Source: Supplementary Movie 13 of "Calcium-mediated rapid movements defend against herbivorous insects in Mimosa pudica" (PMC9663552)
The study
The authors make transgenic M. pudica, the sensitive plant, carrying a calcium sensor. They touch or wound leaves, record cytosolic calcium and surface electrical potential together, and test the effect of drugs that interfere with calcium.

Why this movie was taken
It is the control, without chelator, for a leaf treated with 50 mM EGTA, which binds calcium. The detached leaf expresses GCaMP6f (brighter when cytosolic calcium rises) and lies upside down under a fluorescence stereomicroscope. Left panel: GCaMP6f in false colour, apparently purple for low and red to yellow for high signal; a white arrow marks the leaflet wounded with scissors. Two recording electrodes enter from the sides and touch the rachilla, the axis bearing the leaflets. Right panel: graph against time after wounding, with calcium (ΔF/F0) in red and surface potential (mV) in blue; dark and pale shades presumably mark the two recording positions. Images every 0.2 s; printed clock 0.0 to 19.8 s. No scale bar visible.

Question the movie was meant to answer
What do calcium and surface potential do in the rachilla after one leaflet is wounded, when and where?

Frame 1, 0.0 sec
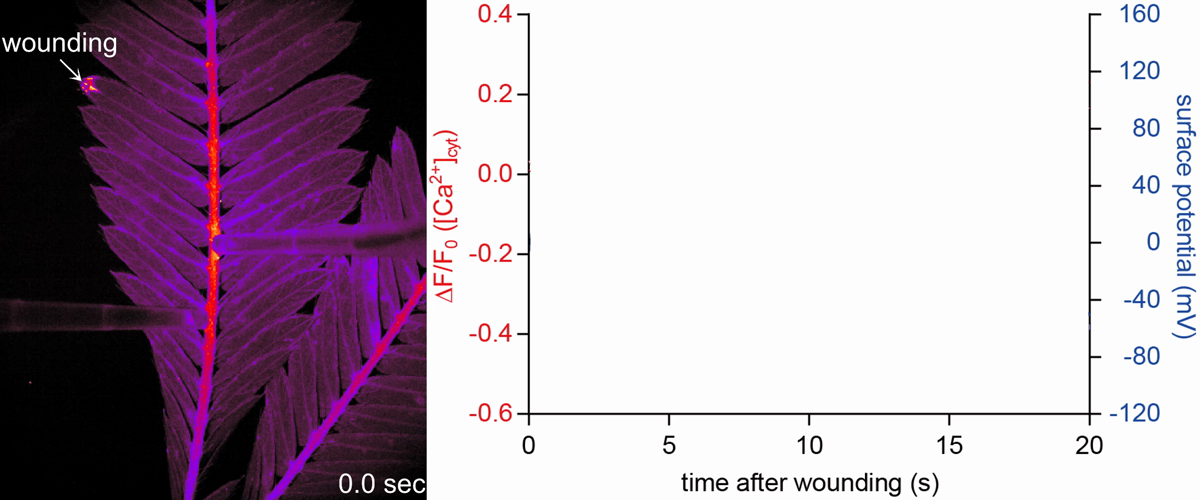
This is a detached Mimosa leaf with its leaflets paired along a rachilla, each hinged on a small motor organ, the tertiary pulvinus. Earlier work indicates that wounding sends an electrical signal through the vascular tissue. When it reaches a pulvinus, motor cells on one side lose ions, then water and turgor, and the leaflet folds, which may startle or deter herbivores. Calcium entering the cytosol probably helps link the electrical signal to this ion loss. With no EGTA to bind apoplastic calcium, this control tests whether calcium and surface potential change together, and in what order along the rachilla.

The leaf is still in its resting posture, with leaflets spread and no pair folded. Only the cut tip of the marked leaflet stands out, so its damaged cells have probably already taken up calcium, although exposed or torn tissue could also shine. The rachilla is bright along much of its length, but without an earlier image this cannot be read as a calcium rise: thick tissue, more sensor or autofluorescence would do the same, hence the use of ΔF/F0. Two electrodes touch the rachilla at successive distances from the wounded leaflet, probably toward the leaf base, where the two rachillae converge. No trace is drawn yet.

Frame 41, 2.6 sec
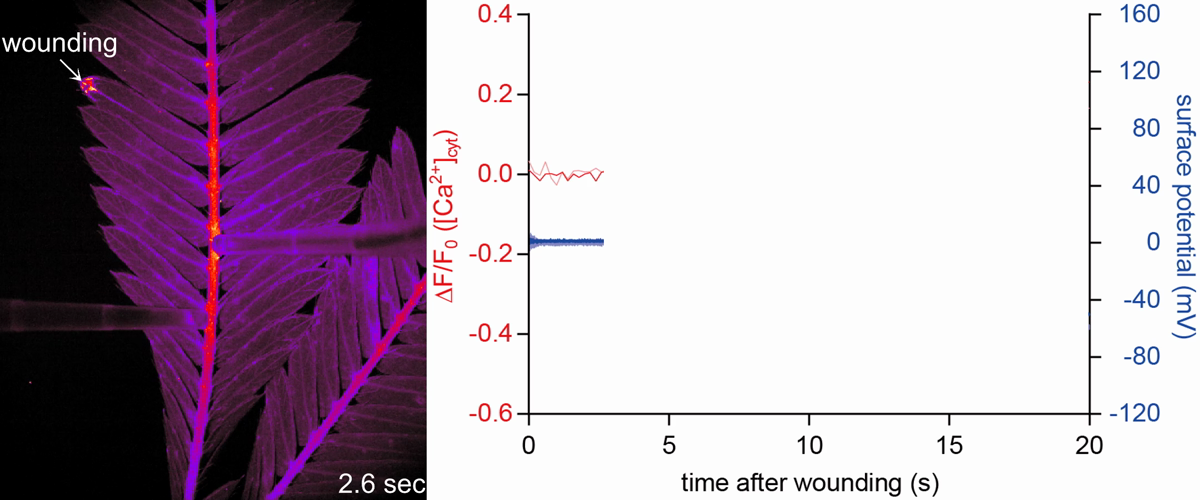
A calcium wave is already travelling down the midvein of the wounded leaflet, although it has not reached the rachilla. GCaMP6f rises in the vein just behind the cut from about 0.8 s, and by 2.6 s a continuous front has covered roughly a third of the way to the leaflet base. The midveins of the neighbouring leaflets do not change, so this is a response to the cut and not a jolt to the leaf. Cells along the vein are probably admitting calcium as a wound signal passes, whether that signal is chemical, hydraulic or electrical.

The recorded rachilla is still at rest: both calcium traces flicker within a few hundredths of zero ΔF/F0 and both surface potentials stay near 0 mV. No leaflet has folded, so motor cells have kept their turgor. The rachilla's steady brightness is therefore its resting signal, and the flat traces give a clean baseline for timing calcium against voltage.

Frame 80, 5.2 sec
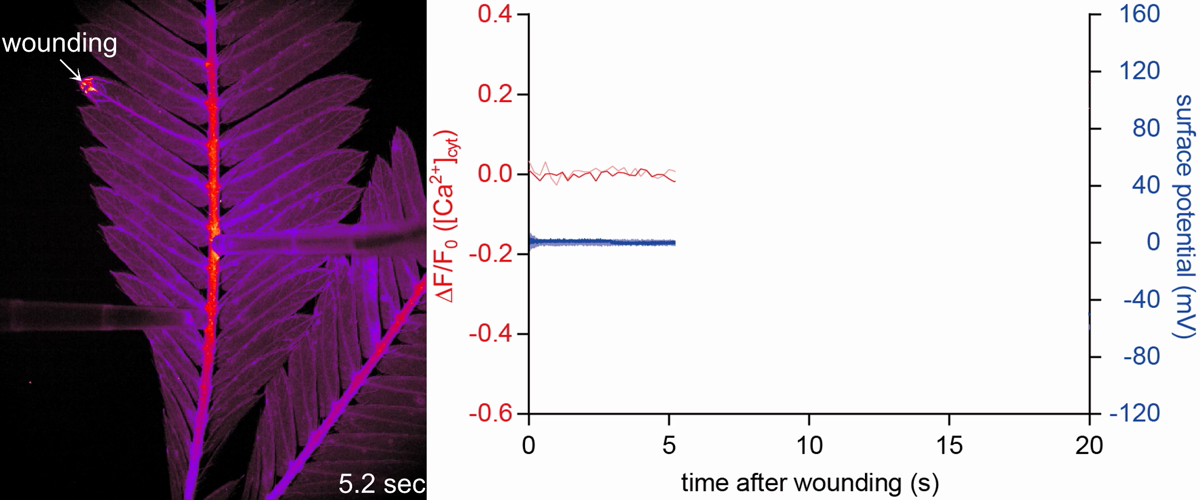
The calcium wave reaches the base of the wounded leaflet, and so the doorstep of its pulvinus and the rachilla. Its front in the midvein was about 60% of the way down at 4.0 s and arrives at the leaflet base at about 5.0 s, with the vein behind it still raised. It speeds up on the way, moving two to three times faster near the base than near the cut. Simple diffusion from the wound would slow down instead, so the signal is probably renewed along the vein or carried by flow in it; a more excitable basal vein would also fit. Neighbouring leaflets' veins remain unchanged.

The recorded rachilla is still at rest: calcium stays within a few hundredths of zero ΔF/F0, the potentials hold near 0 mV apart from a slight drift in one, and no leaflet has folded.

Most of the wait is thus travel time along the vein. In Mimosa petioles, electrical signals have been recorded at about 2 cm/s (PMC10198565), which would probably cross a leaflet faster than this. In Arabidopsis, slower wound-induced calcium waves in veins are attributed to bulk flow of chemicals (PMC9586480), a plausible but untested explanation here.

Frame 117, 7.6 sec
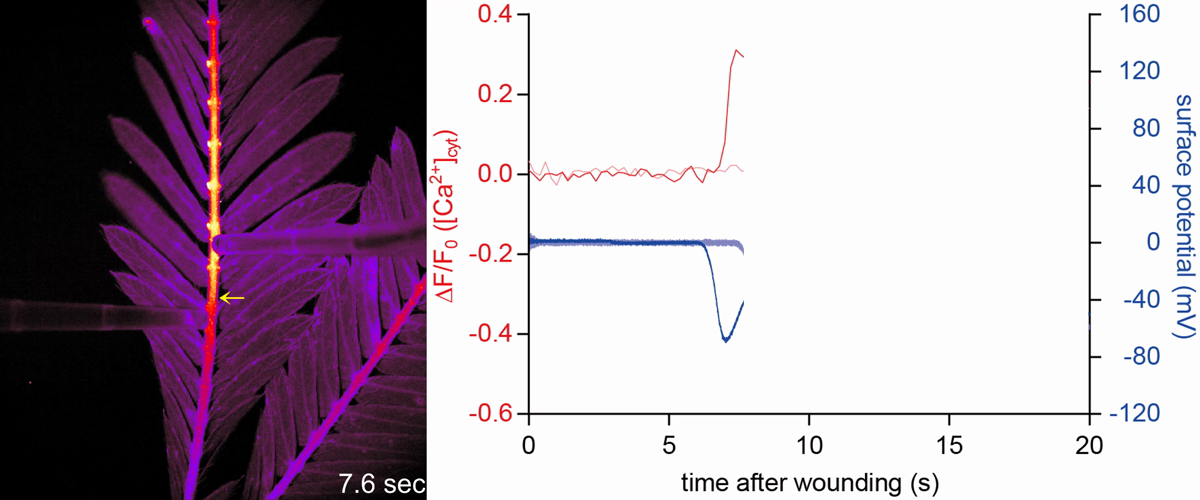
The wound signal has entered the rachilla at the wounded leaflet's base and is now propagating along it. The node there lights up with GCaMP6f signal at 5.4 s, just after the vein wave reached the leaflet base, so there is little extra delay at the pulvinus. The calcium then spreads both toward the apex and toward the leaf base; the marked basal front passes about three leaflet pairs in 2 s, at a fairly steady pace and several times to slightly faster than in the vein. This suggests regeneration by successive cells rather than simple diffusion.

At the nearer electrode, surface potential begins falling at about 6.2 s and reaches about −70 mV near 7 s, as expected when underlying cells depolarise. Calcium starts up about half a second later and peaks near 0.31 ΔF/F0 at 7.4 s, while voltage is already recovering. Voltage thus appears to lead, though sensor lag or electrical spread ahead of the front could contribute. The farther site repeats the order: voltage just dips, calcium is flat.

Leaflets fold pair by pair, starting roughly half a second behind the front. Nodes shine brightest, so calcium has probably risen in the pulvini, promoting ion and water loss from motor cells.

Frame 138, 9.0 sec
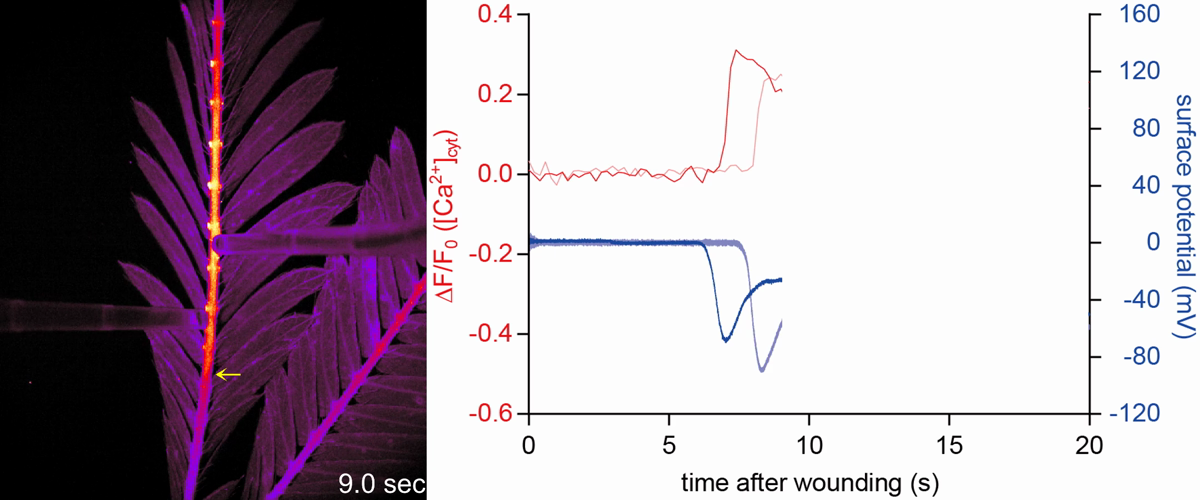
The excitation wave passes the farther recording site and continues basally, so the rachilla is relaying it without obvious loss of amplitude. The front crosses about two more leaflet nodes in 1.4 s, about a fifth slower than before, and both voltage and calcium arrive about 1.3 s later than at the nearer site. The farther voltage dip is deeper (about −90 versus −70 mV) and its calcium rise nearly as large (about 0.25 versus 0.31 ΔF/F0), as expected if each stretch regenerates the signal.

The order repeats: potential starts falling near 7.5 s, calcium follows near 8 s, when most of the voltage drop has occurred. Depolarisation may open calcium channels, but electrical spread ahead of the front remains possible.

Behind the front, nearer-site calcium declines to about 0.2, probably through pumping, while voltage recovers only to about −27 mV and levels off. Leaflets there fold further toward the apex as pulvini lose turgor; the neighbouring rachilla shows no clear response.

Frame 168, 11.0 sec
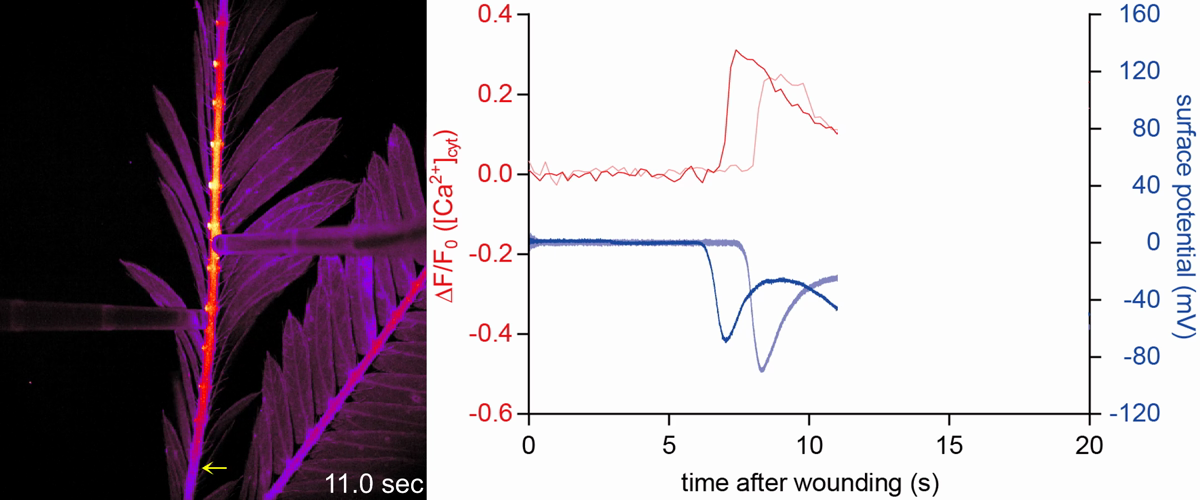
The calcium wave has nearly reached the base of the rachilla, but it is slowing: the front covers roughly a quarter less distance per second by 11 s than at 9 s. Basal tissue may be thicker or less excitable, though tilt of the rachilla would also shorten the apparent path. The neighbouring rachilla and its leaflets still look at rest.

Both recorded sites are now clearing calcium, with ΔF/F0 down to about 0.1, probably through pumping out of the cytosol. The farther site holds near 0.22 until about 9.8 s, then drops quickly.

Voltage and calcium separate here. The farther potential recovers to about −25 mV, but the nearer one, which only paused at −27 mV, drifts down again to about −45 mV without a second calcium rise. This could be a slower wound potential following the action potential, as known in Mimosa, or altered electrode contact as tissue moves.

Leaflets beyond the farther electrode fold a second or more after the front passes, the time their motor cells probably need to lose ions and water.

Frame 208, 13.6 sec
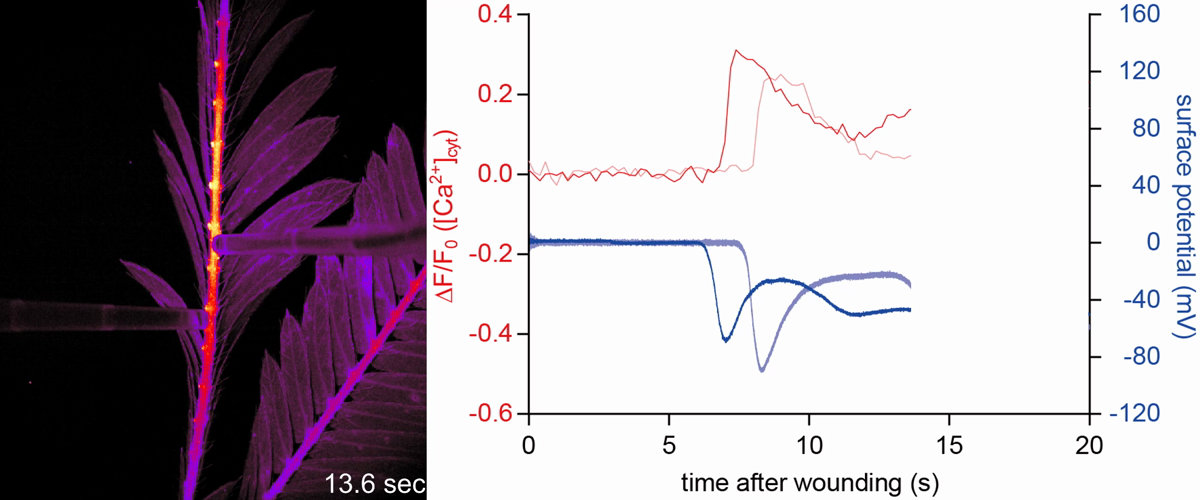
A second, slower excitation is probably moving down the rachilla behind the first. At the nearer site calcium bottoms out near 0.08 ΔF/F0 at about 11.6 s and climbs again to about 0.16. This follows the second voltage fall, which had reached about −50 mV and is now easing slightly, so voltage again leads. At the farther site calcium has settled near 0.04, but its potential, steady around −23 mV, begins to dip at about 13.2 s.

The later calcium rise weakens my earlier electrode-contact explanation and favours a real wound potential. The rachilla hardly shifts while its calcium climbs, and the neighbouring rachilla's signal stays flat, so tissue movement is an unlikely cause. The second voltage fall reaches the farther site over 3 s after the nearer one, against 1.3 s for the first, as expected of a variation potential driven by spreading chemicals or pressure. In other Mimosa recordings, cutting a leaf likewise gives an action potential and then, after a delay, a variation potential (PMC10198565).

The first calcium front leaves the imaged rachilla near 11.8 s, and the last visible basal leaflets finish folding soon after. Several leaflets next to the electrodes stop half folded, probably because the electrodes or other leaflets block them. The neighbouring rachilla's leaflets stay open.

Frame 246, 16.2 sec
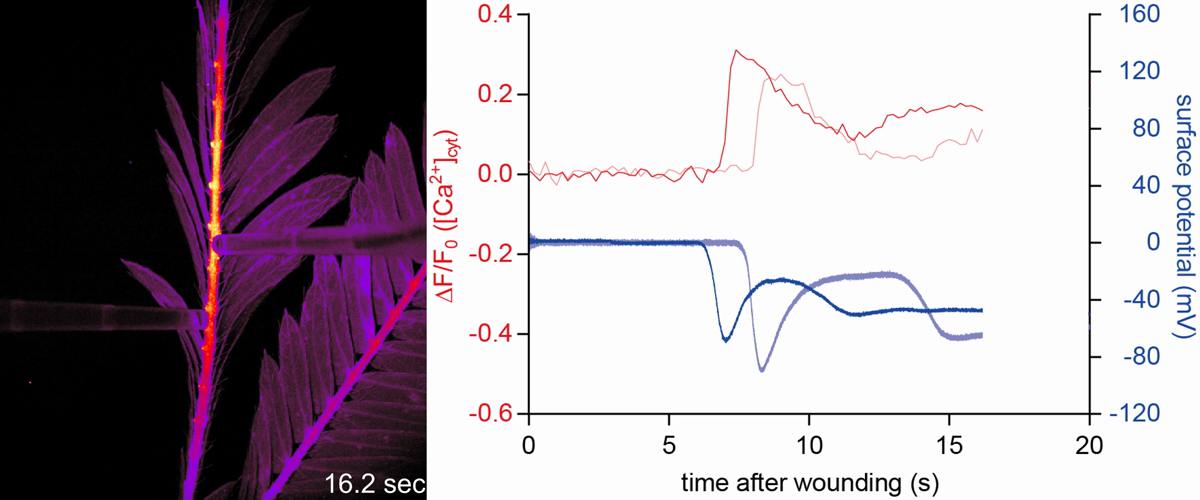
The second, slower excitation has now reached the farther site, so it does travel down the rachilla. Potential there falls from about −23 to −67 mV between 13.2 and 15.2 s, then levels off. Calcium starts up near 14.3 s, with more than half that fall complete, and climbs unevenly from 0.04 to about 0.11 ΔF/F0. Voltage leads calcium again, and this calcium rise lags the nearer site's by nearly 3 s, about twice the first wave's delay.

Because the second response repeats at both sites in the same order, local electrode disturbance becomes unlikely. The fall is larger at the farther site, unlike a typical variation potential, which weakens with distance, though unequal electrode contact could mislead.

At the nearer site, calcium holds near 0.16–0.17 and potential near −48 mV, so cells probably remain depolarised with continuing calcium entry. The folded leaflets barely move, having already responded to the first wave; the neighbouring rachilla's leaflets stay open.

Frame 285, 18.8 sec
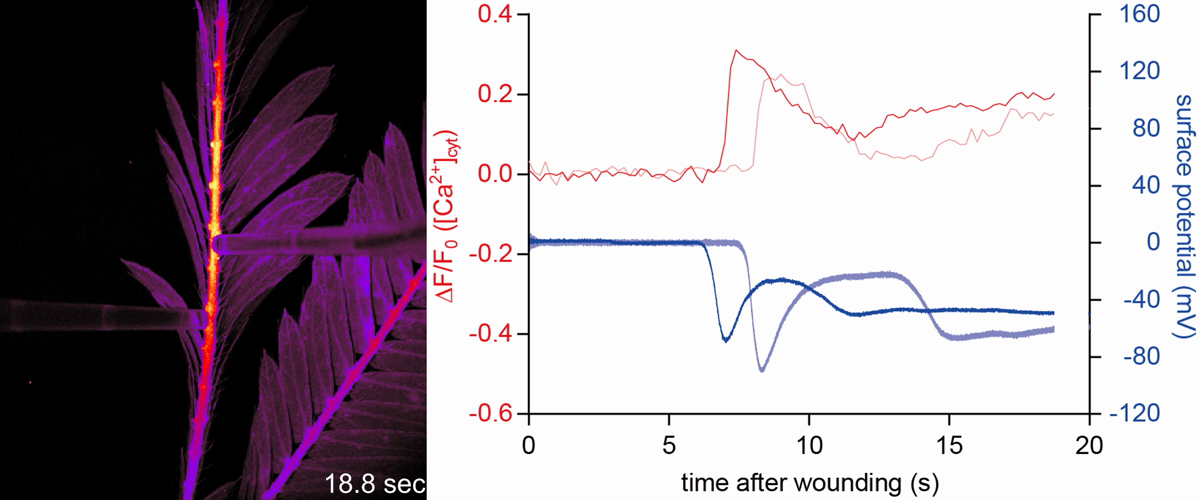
The second calcium rise is still creeping toward the leaf base, and behind it the rachilla stays in a sustained, partly depolarised state rather than firing another spike. GCaMP6f climbs again just over one leaflet pair beyond the farther electrode at about 16.4 s and two pairs beyond it at about 17.4 s. This slow front covers the same stretch at little more than half the first wave's pace, so the second signal does not end at the electrodes.

Nearer-site calcium, which I had read as a plateau, creeps up to about 0.20 ΔF/F0, and the farther site reaches about 0.15. Meanwhile the potentials hardly move, staying near −50 mV at the nearer site and recovering only from about −65 to −61 mV at the farther one. Slow calcium entry that outpaces pumping would probably explain this, in contrast with the first wave's sharp rise and quick clearing.

Much of the gain comes at both sites at nearly the same time, around 17 s, with no clear new voltage step, so that step is not a separate travelling wave between them. The neighbouring rachilla does not brighten then and the tissue barely shifts, so it is probably a real calcium change of unknown cause.

The folded leaflets stay folded, so their pulvini have not regained turgor; the neighbouring rachilla's leaflets remain open, so the response is still confined to the wounded rachilla.

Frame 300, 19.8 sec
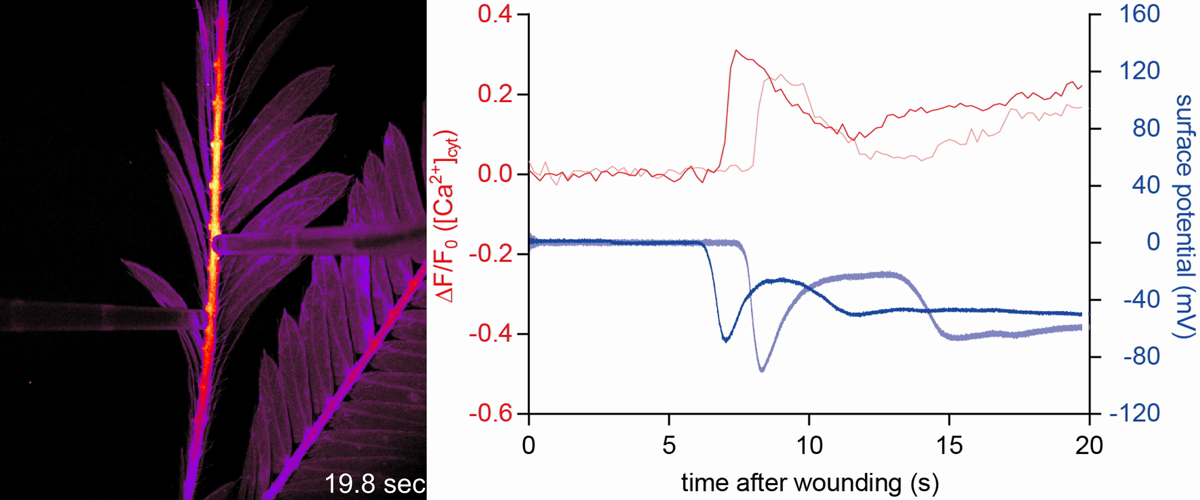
The wounded rachilla stays in its prolonged, partly depolarised state to the end of the recording, with no third wave. Calcium edges up to about 0.22 ΔF/F0 at the nearer site and 0.17 at the farther one, while the potentials stay near −50 and −59 mV, the latter still recovering very slowly. The small calcium gain again comes at both sites together, near 19.2 s, and along the rest of the rachilla, so it is not a propagating signal. The neighbouring rachilla barely changes, which favours continuing slow calcium entry, though a step this small is close to the brightness fluctuations of the whole field. The leaflets remain folded, apart from the few beside the electrodes that stopped half way, and the neighbouring rachilla's stay open.

Over the whole control, one wound sent two successive signals basally, each with the voltage change starting before calcium at both sites, and leaflets folded behind the first. That order and coupling suggest, but cannot prove, that calcium drives the folding. Comparison with the EGTA-treated leaf is needed to test whether calcium is required.

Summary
In a Mimosa leaf, a wound signal travels along the rachilla and makes pulvini fold their leaflets, probably when motor cells lose ions and water. Within a second of the cut a calcium wave starts down the wounded leaflet's midvein; it speeds up and reaches the leaflet base at about 5.0 s. At 5.4 s calcium rises at that leaflet's node and spreads both ways along the rachilla. The basal front passes the nearer recording site near 6.7 s and the farther one about 1.3 s later, slowing gradually, and leaves view near 11.8 s. Its undiminished voltage change suggests that excitable cells regenerate the signal. Leaflets fold behind the front, about half a second late near the wound and about a second late near the base. Calcium then falls, but surface potential recovers only partly. A slower voltage fall follows, from about 9.5 s at the nearer site and 13.2 s at the farther one, each with a second calcium rise that creeps basally beyond both electrodes. At 19.8 s calcium is still elevated, the potentials remain negative, most leaflets stay folded (a few beside the electrodes stopped half way), and the neighbouring rachilla shows no response.

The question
The movie answers when and where clearly for the first wave. Both traces are flat at 5.2 s. Potential falls just after 6 s at the nearer site (to about −70 mV) and near 7.5 s at the farther one (about −90 mV), and calcium follows within about half a second, peaking near 0.31 and 0.25 ΔF/F0. The 7.6, 9.0 and 11.0 s frames show this and the moving front. A slower second change appears at 13.6–19.8 s; the tissue hardly moves then and the neighbouring rachilla stays flat, so its calcium rise is probably real. Voltage starts first each time, although sensor lag, 0.2 s sampling or imperfectly matched recording sites could contribute. This leaf alone cannot show whether calcium is required; in the study's companion movie of an EGTA-treated leaf, both traces stay essentially flat apart from a slow voltage drift, and the leaflets stay open for 20 s.

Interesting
First, the signal spends 5 s in one small leaflet, not waiting but travelling as a calcium wave that moves two to three times faster near the base than near the cut. I am confident of the wave and its acceleration, but not of the cause: flow of a wound chemical, as proposed for Arabidopsis veins (PMC9586480), or excitation could carry it. Electrodes on the vein and pulvinus, with cuts at different distances, would separate these.

Second, the later voltage fall takes over 3 s between sites, yet the already folded leaflets barely move. Two other control leaves of the study (Movies 8 and 9) repeat this spike, slow fall and second calcium rise, and cutting Mimosa leaves elsewhere gave an action potential followed by a variation potential (PMC10198565). I am fairly confident that it travels; whether it prolongs the response or serves defence is a guess. Comparing touch or cooling with wounding would test this.

Third, leaflet nodes hold their signal longer than the rachilla between them: near the farther electrode, nodes keep over two thirds of their brightening at 11.6 s, while the stretches between fall to about a third or less. Pulvini may take up more calcium or clear it more slowly. Confidence is low to moderate, because false colour is not a linear scale and folding could expose more tissue; imaging restrained pulvini with a ratiometric sensor would separate these.

